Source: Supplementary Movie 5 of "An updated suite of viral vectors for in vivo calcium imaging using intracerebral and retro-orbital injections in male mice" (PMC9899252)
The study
The authors deliver genetically encoded calcium sensors to the brains of adult male C57BL/6J mice with PHP.eB AAVs, injected either into the brain or behind the eye, and compare the sensors, with and without soma-targeting tags, by imaging through a cranial window.

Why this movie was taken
It is an example of one soma-targeted sensor after intracerebral injection. Neurons in primary visual cortex express Ribo-jGCaMP8m from a synapsin promoter (shown in grey, brighter when calcium rises); the RPL10a ribosome tag is meant to keep the sensor in the cell body. Single-panel two-photon recording (920 nm) in an awake, head-fixed mouse free to run on a wheel. Images were acquired at 30.9 Hz and the video is averaged across 20 frames. Not stated for this movie: weeks after injection, depth, field size, elapsed time, and whether visual stimuli were shown. No scale bar or clock.

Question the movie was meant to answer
Where in the tissue is the sensor's fluorescence seen, how is it distributed across the field, and does it change over time?

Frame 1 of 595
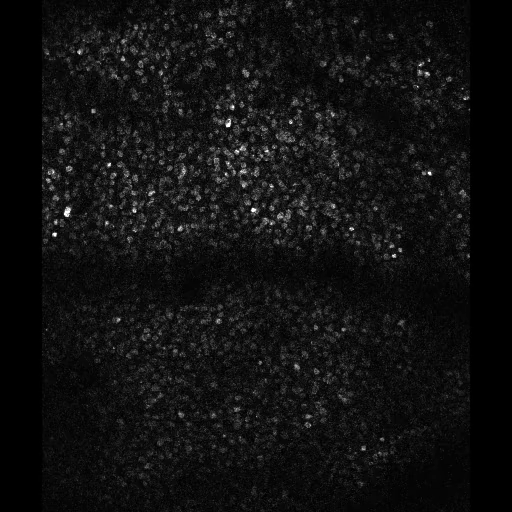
These are neurons of primary visual cortex in an awake mouse, each making its own calcium sensor. When a neuron fires, calcium enters through voltage-gated channels, binds the calmodulin part of jGCaMP8m and makes its GFP fluoresce more. Pumps then clear the calcium and the signal falls. The synapsin promoter restricts expression to neurons, excitatory and inhibitory alike, and the RPL10a fusion should hold the sensor with ribosomes, which are concentrated in the cell body. The recording tests whether the signal stays there and follows each cell's activity.

At this moment hundreds of somata carry a low signal, many as rings around a darker centre, as expected if the sensor sits in cytoplasm and is kept out of the nucleus. The neuropil between them is dark and no long processes stand out, which fits soma targeting. Scattered cells are much brighter; they may be firing, or may simply hold more sensor, some perhaps filling the nucleus, and one frame cannot decide. Labelled cells are densest and brightest on one side of a dark band, probably the shadow of a large surface vessel. The dimmer population beyond it could reflect less virus spread or a different depth or optical path.

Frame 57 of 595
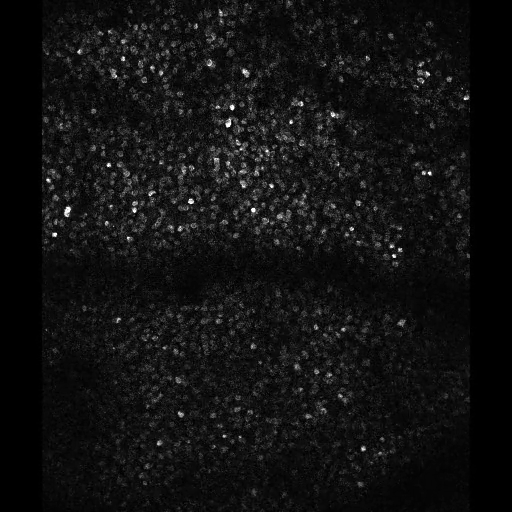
Dozens of neurons on both sides of the dark band are now becoming active over the same short stretch, while most of their neighbours change little. Signal sags at first; then, in the last third of the interval, cells that had been dim or hard to pick out brighten, including a soma just above the band and several in the upper part of the field. By the end nearly fifty are clearly brighter and only a few dimmer. Their onsets bunch more than independent timing would give, which fits a shared drive recruiting a subset, perhaps vision, running or arousal. The ring pattern of the resting cells keeps its place and form, so calcium entry during spiking is likelier than a change of focus. The averaging spans about 0.65 s, longer than a single-spike jGCaMP8m response, so the clearest signals probably reflect bursts or sustained firing.

A few of the brightest somata hardly change throughout, which favours high sensor content, perhaps with filled nuclei, over brief firing, though tonic activity remains possible. The neuropil stays dark even as somata light up, strengthening the case for soma targeting.

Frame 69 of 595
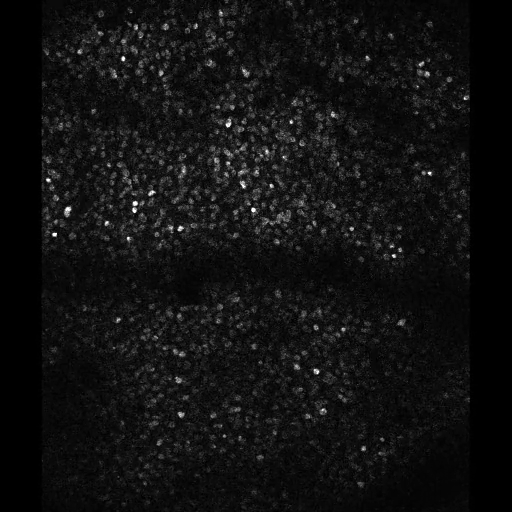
Several neurons are returning toward baseline while others become active, so the set of active cells is changing within a stable population. On the densely labelled side, one bright soma fades early in the interval, and another farther from the dark band fades mainly toward the end. Meanwhile one member of a closely spaced pair brightens beside its already bright partner, a patch of adjacent somata near the band becomes more distinct, and two cells across the band brighten.

This staggered rise and fall fits each neuron's own spiking and argues against shared dimming or tissue movement, since many neighbours keep their place and brightness. The fading cells have probably stopped or slowed firing, letting pumps and exchangers extrude calcium so that it unbinds from the sensor. Their decay cannot be read as jGCaMP8m kinetics: if the average is a running one, it would stretch a brief response. The neuropil again shows no matching rise.

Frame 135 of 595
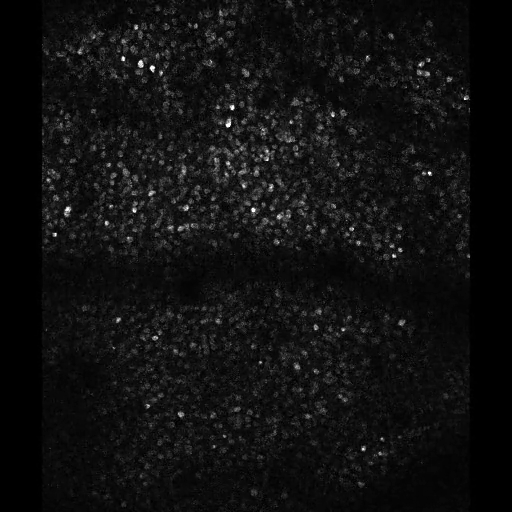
Single neurons are now switching on, off and on again, which best separates activity from high sensor content. The soma just above a persistently bright cell in the dense region brightens early, dims, then brightens again by the end. In the upper part of the field, one cell rises modestly, falls back, then returns strongly beside a newly bright neighbour. Each rise probably reflects a fresh burst of spikes, with calcium cleared between bursts. Their shared final rise could reflect common input, but one coincidence cannot show a connection.

Across the dark band, a neuron fires two separate flares and is back near baseline by the end, while another that began bright fades. The upper member of a close pair on the densely labelled side also loses its signal while its partner persists.

Midway, several upper cells and others in the dense region brighten together for a short time. The resting cells around them keep their form and place, so this looks more like a brief shared drive than brain motion. Signal stays somatic, with no visible neuropil rise.

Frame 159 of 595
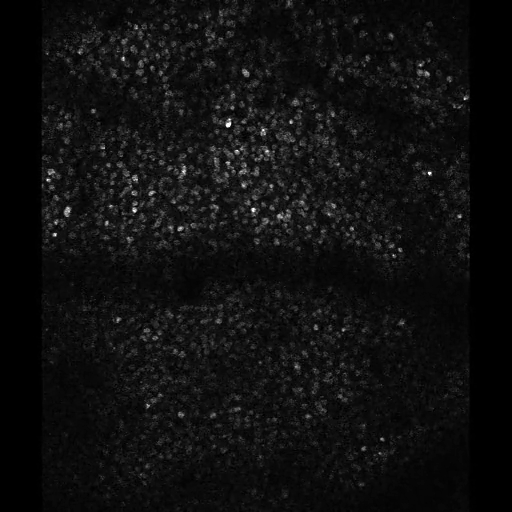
The population is quietening: roughly thirty neurons lose signal over this interval and only a handful gain, so the field enters one of its least active states so far. They stop at different times. The two bright cells in the upper part of the field lose most of their signal first, while the soma just above the persistently bright cell stays lit and fades only late. A shared drive has probably been withdrawn, with each cell's own spiking deciding when calcium extrusion overtakes entry. The persistently bright neighbour barely changes, again suggesting high sensor content.

Meanwhile, a neuron in the dense region below that neighbour brightens, peaks and fades on its own, and another nearby becomes distinct as it wanes. The flare lasts less than 20 video frames. Neighbouring video frames share fine grain over about six or seven frames, so each is probably a running average that overlaps the next. If 20 acquired frames span that many video frames, the flare lasted only a second or two, most likely a short firing bout blurred by the averaging.

The neuropil shows no matching rise.

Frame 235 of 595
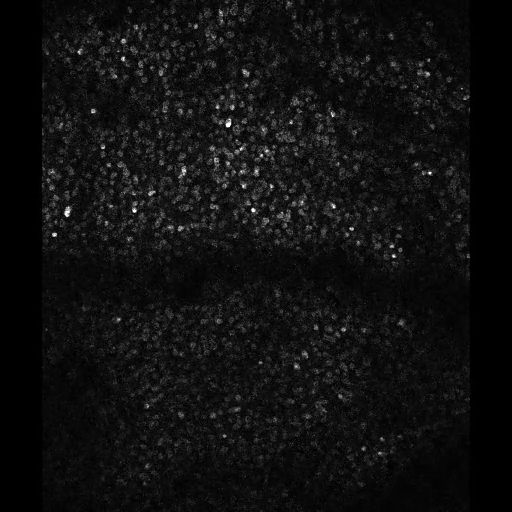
The population is near its quietest, and only isolated neurons start activity episodes while others end, so the active set is small but still turns over. In the dense region, the neuron below and to one side of the brightest soma loses its signal early, brightens again midway, then fades by the end; calcium was probably cleared between firing bouts. The surrounding cells keep their form and brightness at its second rise, so brain motion is an unlikely cause.

A soma farther to that side builds over the later part of the interval, which fits sustained or repeated spiking better than a single spike. By the end, two small somata just above the brightest cell, lying side by side, and a close pair across the dark band also stand out. Their lateness could reflect common input, but they are too few to show it. Meanwhile, a neuron near the lateral edge and several others in the dense population dim.

The brightest soma stays nearly constant, still favouring high sensor content. Signal remains somatic, with no sustained neuropil rise, supporting local retention of the ribosome-tagged sensor.

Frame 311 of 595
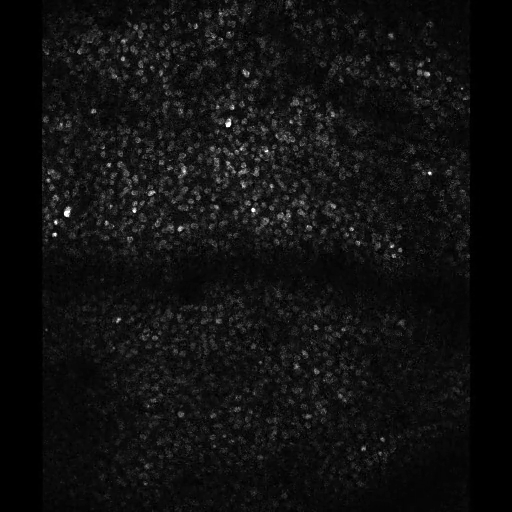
The active set keeps turning over within a quiet population, now mostly through short single-cell episodes. Many of the neurons lit at the start, including several in the upper field, the late-building soma in the dense region and the close pair across the dark band, drop back first, probably because firing slows and pumps and exchangers extrude calcium.

Different neurons then take their turn. Just across the band, one soma flares strongly, goes quiet, then brightens more weakly later, most likely two separate firing bouts. Around its first flare, a cell below the brightest soma rises briefly. A cell in the lateral dense region follows, then one close to the band, each subsiding while its neighbours hold steady. Such separate peaks fit individual spiking better than a field-wide drive. By the end, a small soma near the lateral edge stands out again after an earlier brief rise; its neighbours do not follow it, so a second firing bout is the likely cause.

Surrounding neuropil stays dark even beside the strongest flare, further support for soma retention.

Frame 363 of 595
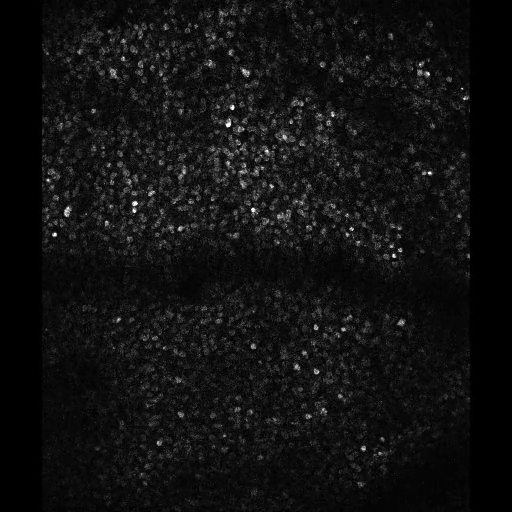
Scattered neurons on both sides of the dark band switch on almost together at the end, after a stretch of mostly separate episodes. Early on, a cell near the lateral edge flares and falls back, probably a short firing bout. Midway, the two small somata just above the brightest cell light up again, then dim; only one returns at the end. That repeated pairing hints at shared input, but does not show a connection.

The final rise also includes one member of a close pair, directly above its steadily bright partner, several upper cells and many across the band: more than forty neurons brighten and almost none dim. Most neighbours stay near baseline, so the sparse pattern suggests a common drive recruiting a subset, perhaps visual input, running or arousal. The large bright soma near the lateral edge dims both midway and at the end, so a small focal shift could contribute there, although the resting tissue otherwise keeps its form.

The neuropil stays dark even during this broad recruitment, again fitting soma retention.

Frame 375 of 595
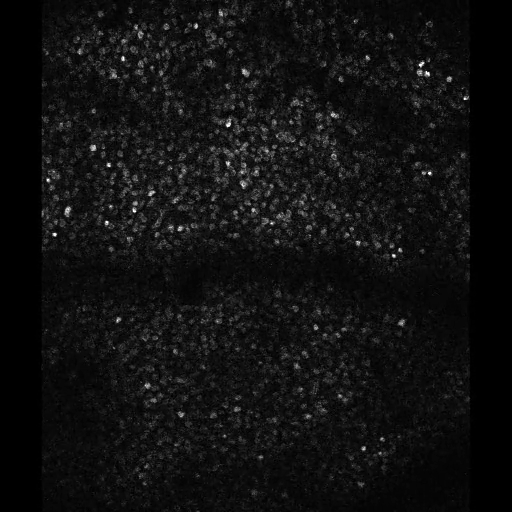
The neurons recruited together at the end of the last interval are now falling silent at different rates, so the shared episode was brief. Several cells across the dark band lose most of their signal first, while the soma directly above its persistently bright neighbour fades over a longer stretch. Whatever drove them probably ended, and each cell's decline then depended on how soon its own spiking stopped and calcium was extruded. A single refocusing movement would not readily give such staggered decay, although an image-edge shift midway means motion may still contribute.

Other neurons are on their own schedules. A soma across the band brightens and then weakens, and in the dense region a close pair stays lit until both members dim near the end. A cell there then flares as they fade, and a small cluster toward the opposite lateral edge strengthens and stays bright, probably through continued firing.

The neuropil follows neither the rises nor the falls.

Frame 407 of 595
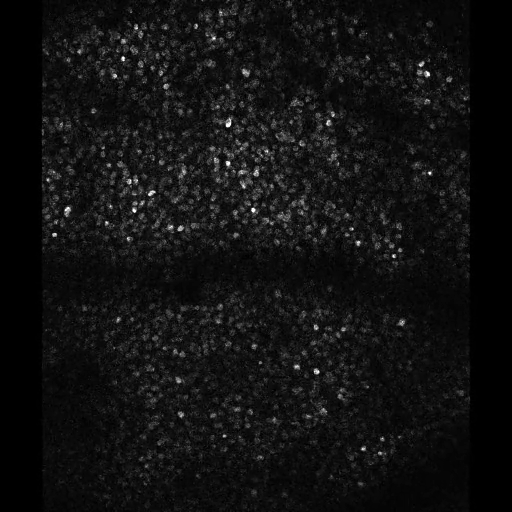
Neurons are again trading places in the active set, with some switching off early and a broad group switching on late. In the dense region, two somata on the side nearer the lateral edge lose their signal first, as does a cell across the dark band, probably because spiking slowed and calcium was extruded. Midway, a soma closer to the band brightens and stays bright, and one below the brightest cell strengthens. The resting cells keep their form as these rise, so continued firing explains them better than a change of focus.

By the end, a close pair in the dense region, an isolated cell above them and a neuron across the band become bright within a few frames of one another. They are the strongest of several dozen cells that brighten together, more than chance bunching would give, so a shared drive to a subset is likely, although its source is not recorded. The small cluster near the opposite lateral edge stays mostly lit, making tonic firing or high sensor content both plausible. Neuropil remains dark.

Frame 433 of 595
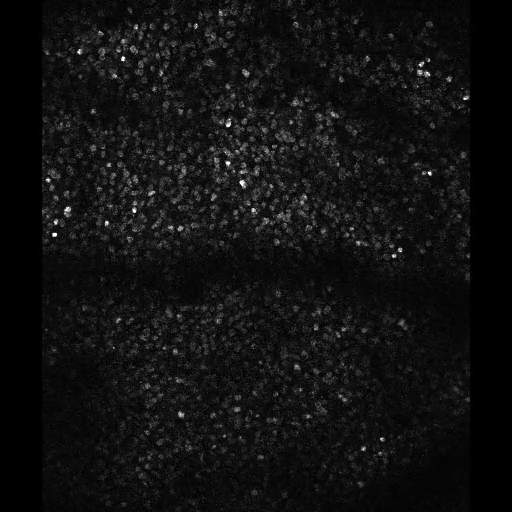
Neurons in the dense region are now finishing activity episodes in overlapping groups, while those across the dark band quieten sooner. Across the band, a strongly lit soma fades over the first part of the interval and stays dim, probably because its spiking stopped and calcium was extruded. In the dense region, a local group of somata, including a close pair, strengthens or stays bright through midway, then mostly dims toward the end. The resting cells between them do not change form, so focal movement is an unlikely cause; shared local input is possible.

The soma below the brightest cell loses its signal early and regains most of it later, consistent with two firing bouts. Late on, another soma just below it flares sharply and remains bright, as a cell closer to the band weakens. The cluster near the opposite lateral edge stays lit, so tonic firing and high sensor content remain unresolved there. Neuropil shows no matching change.

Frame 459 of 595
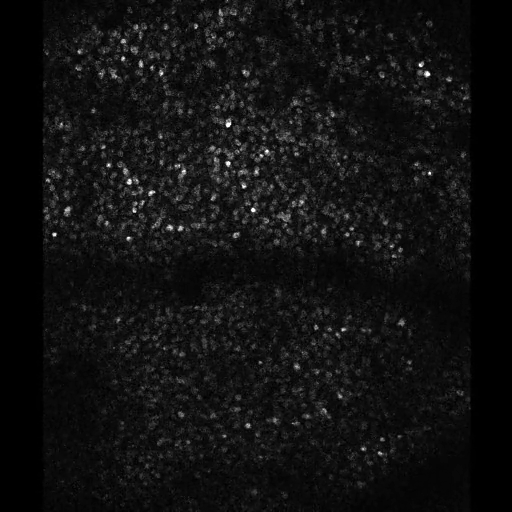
Neurons are handing activity from one set to another, ending with a broad scattered recruitment. The soma that flared below the brightest cell stays lit at first, then fades midway, and a close pair near the dark band loses its signal more gradually. Their spiking has probably slowed, letting calcium be extruded. As these decline, a soma nearer the band brightens and stays lit, probably through continued firing. Another in the lateral dense region rises, holds and then dims.

By the end, several upper neurons, others in the dense region and a small group across the band brighten together, some forty cells in all. Most of their neighbours stay near baseline, which fits shared input to a subset better than a field-wide brightness change. However, the image edge starts to drift just as this rise begins, so the brain is probably moving, as it might during running or a postural change, and a change of focus could add to some of the brightening.

In the small cluster near the opposite lateral edge, one member dims while two brighten. This makes changing activity likelier than fixed sensor content for those cells. The neuropil stays dark throughout.

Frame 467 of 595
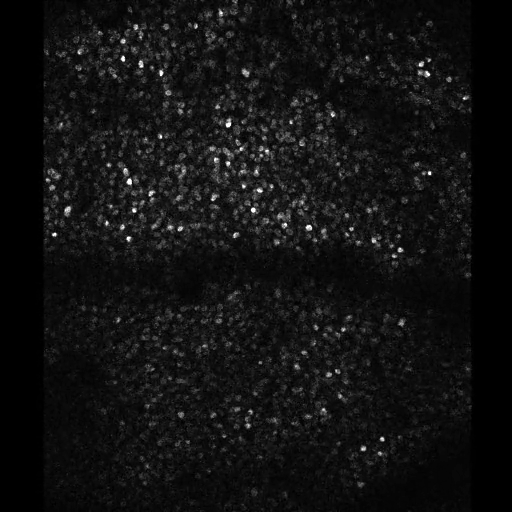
Recruitment is now at its broadest so far: more than fifty neurons brighten and almost none dim. A close pair of somata across the dark band leads, a cell at the near border of the band builds up to become one of the strongest in the field, and others in the dense region follow. These onsets lie only a few frames apart, less than one averaging window, so they are better read as one nearly synchronous event than as a sequence. Each cell has probably begun a firing bout, with calcium entry outpacing extrusion.

The image edge has moved and stays displaced, so the imaged plane may be changing as well. Focus alone does not readily explain single somata rising two- to threefold while their neighbours stay at baseline. A shared drive to a subset, perhaps from the same movement or arousal, is therefore likely but not shown.

The neuropil beside the newly bright somata stays dark, again consistent with soma retention.

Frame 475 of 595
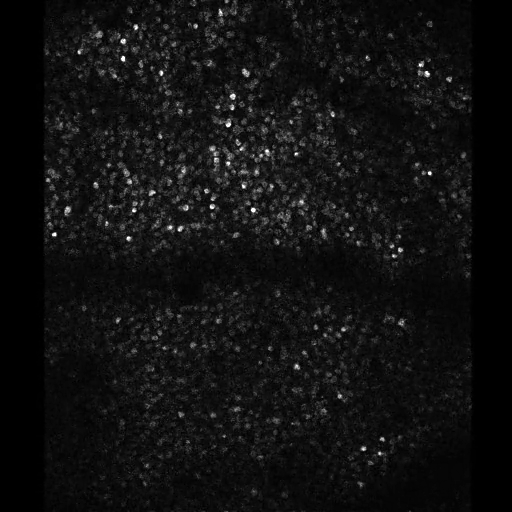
Neurons recruited in the last interval are falling silent while another subset takes over. The close pair across the dark band dims first, and the strong soma at the band's near border holds a little longer before fading, as do several others in the dense region. Their spiking has probably slowed, so calcium extrusion outpaces entry. The field stays displaced as they fade, so they are not simply dimming because the tissue moved back; short firing bouts fit better.

From midway, two small somata stacked above the brightest cell light up together and strengthen to the end. One is the frequently active soma of earlier pairings. The other lies above it and had shown only weak rises, while the earlier partner beside it dims, so this is a new combination rather than the same pair firing again. The image edge moves further as they rise and the brightest cell begins to weaken at the end, so a shift of the imaged plane could contribute. Two other dense-region somata closer to the band also rise and stay lit, and one across the band brightens as its neighbours fade.

The neuropil around the newly active somata stays dark, as expected if the sensor is held in the soma.

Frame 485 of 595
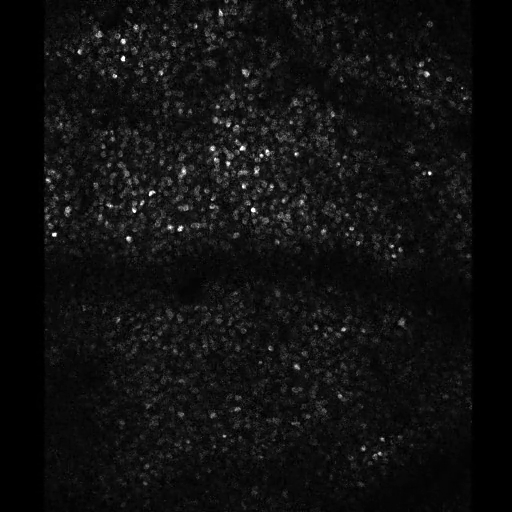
The population is quietening while the tissue itself has moved. The brightest soma, steady for most of the movie, loses about a third of its signal and part of its outline, and the large bright soma near the lateral edge also weakens. The image edge stays displaced, so the microscope is probably cutting these cells at a different depth; their dimming is not good evidence that they stopped firing.

Activity changes on top of this. The two small somata above the brightest cell lose almost all their extra signal, while a cell beside it rises, peaks around midway and fades by the end. A plane that shifts once and stays shifted does not readily produce such a rise and fall, so this is probably a short firing bout. Closer to the dark band, two adjacent somata lose most of their signal, probably because spiking slows and calcium extrusion overtakes entry.

From midway, a soma between these groups and another in the upper field brighten and remain lit, through new firing, the new plane, or both. Across the band, several active cells weaken, with no comparable recruitment replacing them. The neuropil follows neither the rises nor the falls.

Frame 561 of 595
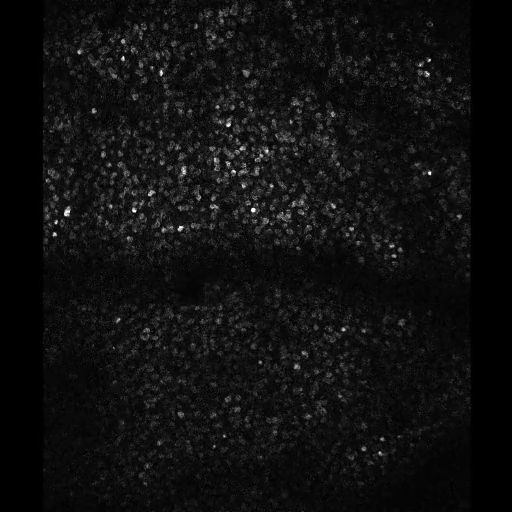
Most neurons recruited earlier fall quiet over this long interval, and part of the change comes from the depth at which the tissue is cut. The brightest soma in the dense region sinks to about half its former signal and shows only part of its outline, then partly recovers before midway. The large bright soma near the lateral edge first dims and jumps back over the same few frames. Two steady cells recovering together suggest a refocusing movement, though few others follow, so firing in the lateral cell remains possible.

Separate activity continues. One soma higher in the field brightens gradually and stays lit. In the middle of the dense region another lights up early, dims, then flares and subsides near the end, consistent with two bouts. A cell near the dark band fades slowly, as do several in the upper field. Across the band, a soma flares late and quickly loses most of its signal.

Toward the end the displaced image edge drifts most of the way back as an upper pair and another steadily bright soma near the lateral edge dim, so the changing plane probably adds to the apparent quietening. The neuropil stays dark even beside the strongest flare, so the changing signal is still confined to cell bodies.

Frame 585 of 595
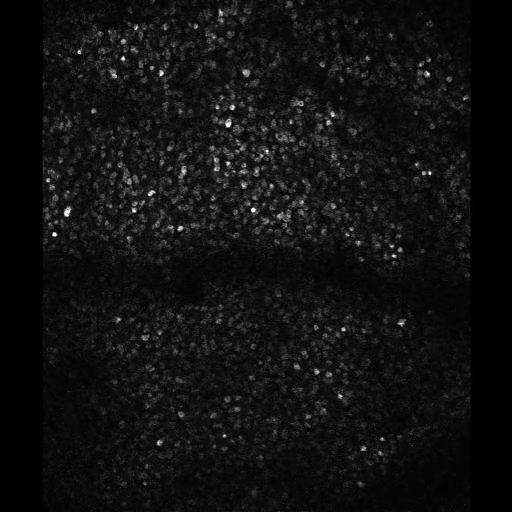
Neurons are first quiet, then a broad scattered group is recruited over the last third of the interval. The local group above the brightest soma loses more of its signal early, probably through slowing spikes. Steadily bright cells, including an upper pair, also dim and then recover. Their shared dip may be a small change of focus or a real lull, since almost no cell is active at that point.

The later rise involves some sixty neurons on both sides of the dark band, with almost none dimming. A soma in the upper dense region climbs to become one of the brightest cells, well above its starting level, and a neighbour joins it. The two small somata lying side by side above the brightest cell light up together again. Across the band, one soma lights up first, then several others follow, while the brightest soma regains its former signal and full outline. That recovery suggests the original plane is back in view, but it does not explain cells that far exceed their neighbours. These have probably begun firing bouts, perhaps under a shared visual, running or arousal drive.

Neuropil beside the strongest responders stays dark, again consistent with ribosome-tagged sensor held in the soma.

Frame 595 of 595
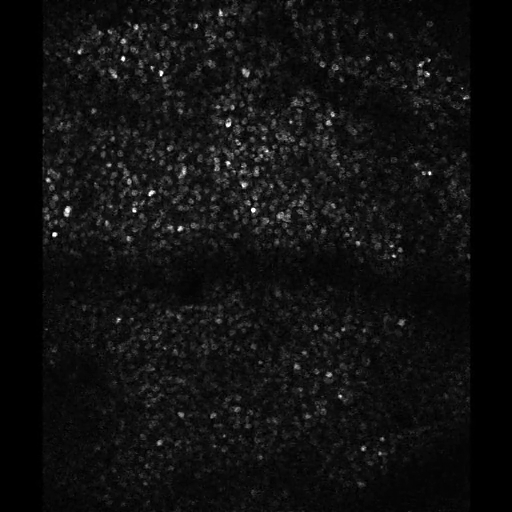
The recruitment reaches its peak in the first few frames, with some cells still brightening, and then the neurons mostly fall silent at different speeds. In the upper dense region, one ring-shaped soma loses its signal almost at once. Across the dark band, one cell drops just as quickly while another fades over several frames, and the two small somata above the brightest cell dim more gradually. Each cell has probably slowed its spiking, so calcium extrusion overtakes entry.

In the middle of the dense region, one soma brightens slightly and stays lit while its close neighbour dims late, suggesting separate firing. The brightest soma weakens slightly by the end, so focus may add to the late dimming; it does not explain the early losses.

Through this final quietening, the signal remains in cell bodies with dark neuropil between them. Across the movie, that supports effective soma targeting, with activity changing cell by cell and in shared episodes within a stable labelled population, though the drive remains unknown.

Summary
Neurons of primary visual cortex carry jGCaMP8m fused to a ribosomal protein. Spiking lets calcium in, the sensor brightens, and pumps and exchangers then lower calcium again. No clock is given, so I use frame numbers. Neighbouring frames appear to overlap as running averages, which would make the movie roughly a minute long. At frame 1, hundreds of somata already hold a low signal, many as rings around a dark nucleus. Activity then comes in shared episodes on both sides of the dark band: dozens of cells brighten together near frames 57, 100, 363, 407, 459–467 and 585, while most neighbours stay near baseline. Between them single cells flare, fade and sometimes repeat (frames 69–135). A long lull from about frame 150 to 350 has only isolated flares. From about frame 455 to 545 the tissue is displaced and cut at a slightly different depth: the brightest soma loses half its signal and part of its outline, then regains both by frame 585. The labelled population stays the same while its active members turn over, to frame 595.

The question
The fluorescence is seen in neuronal cell bodies, with dark neuropil between them. Around strong flares the added signal falls to a few per cent of its peak within about one cell diameter of the soma centre (compare frames 407 and 475). Labelled cells spread across the field but unevenly: they are denser and brighter on one side of a dark band, probably a vessel shadow, and about two thirds as bright beyond it (frames 1, 595). The signal changes over time both cell by cell (frames 159, 311) and in shared episodes (frames 57, 363, 407), while its somatic distribution persists. The movie answers location, distribution and change clearly at this resolution. It supports soma targeting only partly. The paper's movie of untargeted jGCaMP8m shows more haze between somata, but that sensor was injected behind the eye and filmed at a different magnification. Weak neuropil signal could also be lost in the display, and spikes were not recorded.

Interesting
Two small somata lying side by side above the brightest cell lit up together around frames 235, 340 and 585, though only one joined at frame 363, and at frame 475 it fired with a different neighbour. They may share input or tuning. Confidence is low to moderate: before the tissue moved their signals were only modestly more correlated than shifted traces would be. Longer recordings and then paired recordings would test it.

Several somata stay bright almost throughout the first 450 frames. They could hold excess sensor, have filled nuclei, or fire tonically. In other work, neurons whose nuclei fill with GCaMP6m respond less (PMC9699699). I am fairly confident that they are steadier than their neighbours, but unsure why, and the fading of the brightest one near frames 485–510 probably reflects depth rather than firing. A nuclear stain, sensor quantification and electrophysiology would separate these, and repeated imaging would show whether such cells are unhealthy.

Neurons were recruited together near frames 57, 363, 407, 459–467 and 585, in greater numbers than independently timed cells would give. A running, arousal or visual drive could engage a subset, and the episode at 459–467 begins as the brain moves, which hints at behaviour. Confidence is fairly high for co-activation, lower at 459–467 and 585 where focus may contribute, and low for the cause. Wheel speed, pupil size and controlled stimuli, aligned to depth-corrected traces, would test it.

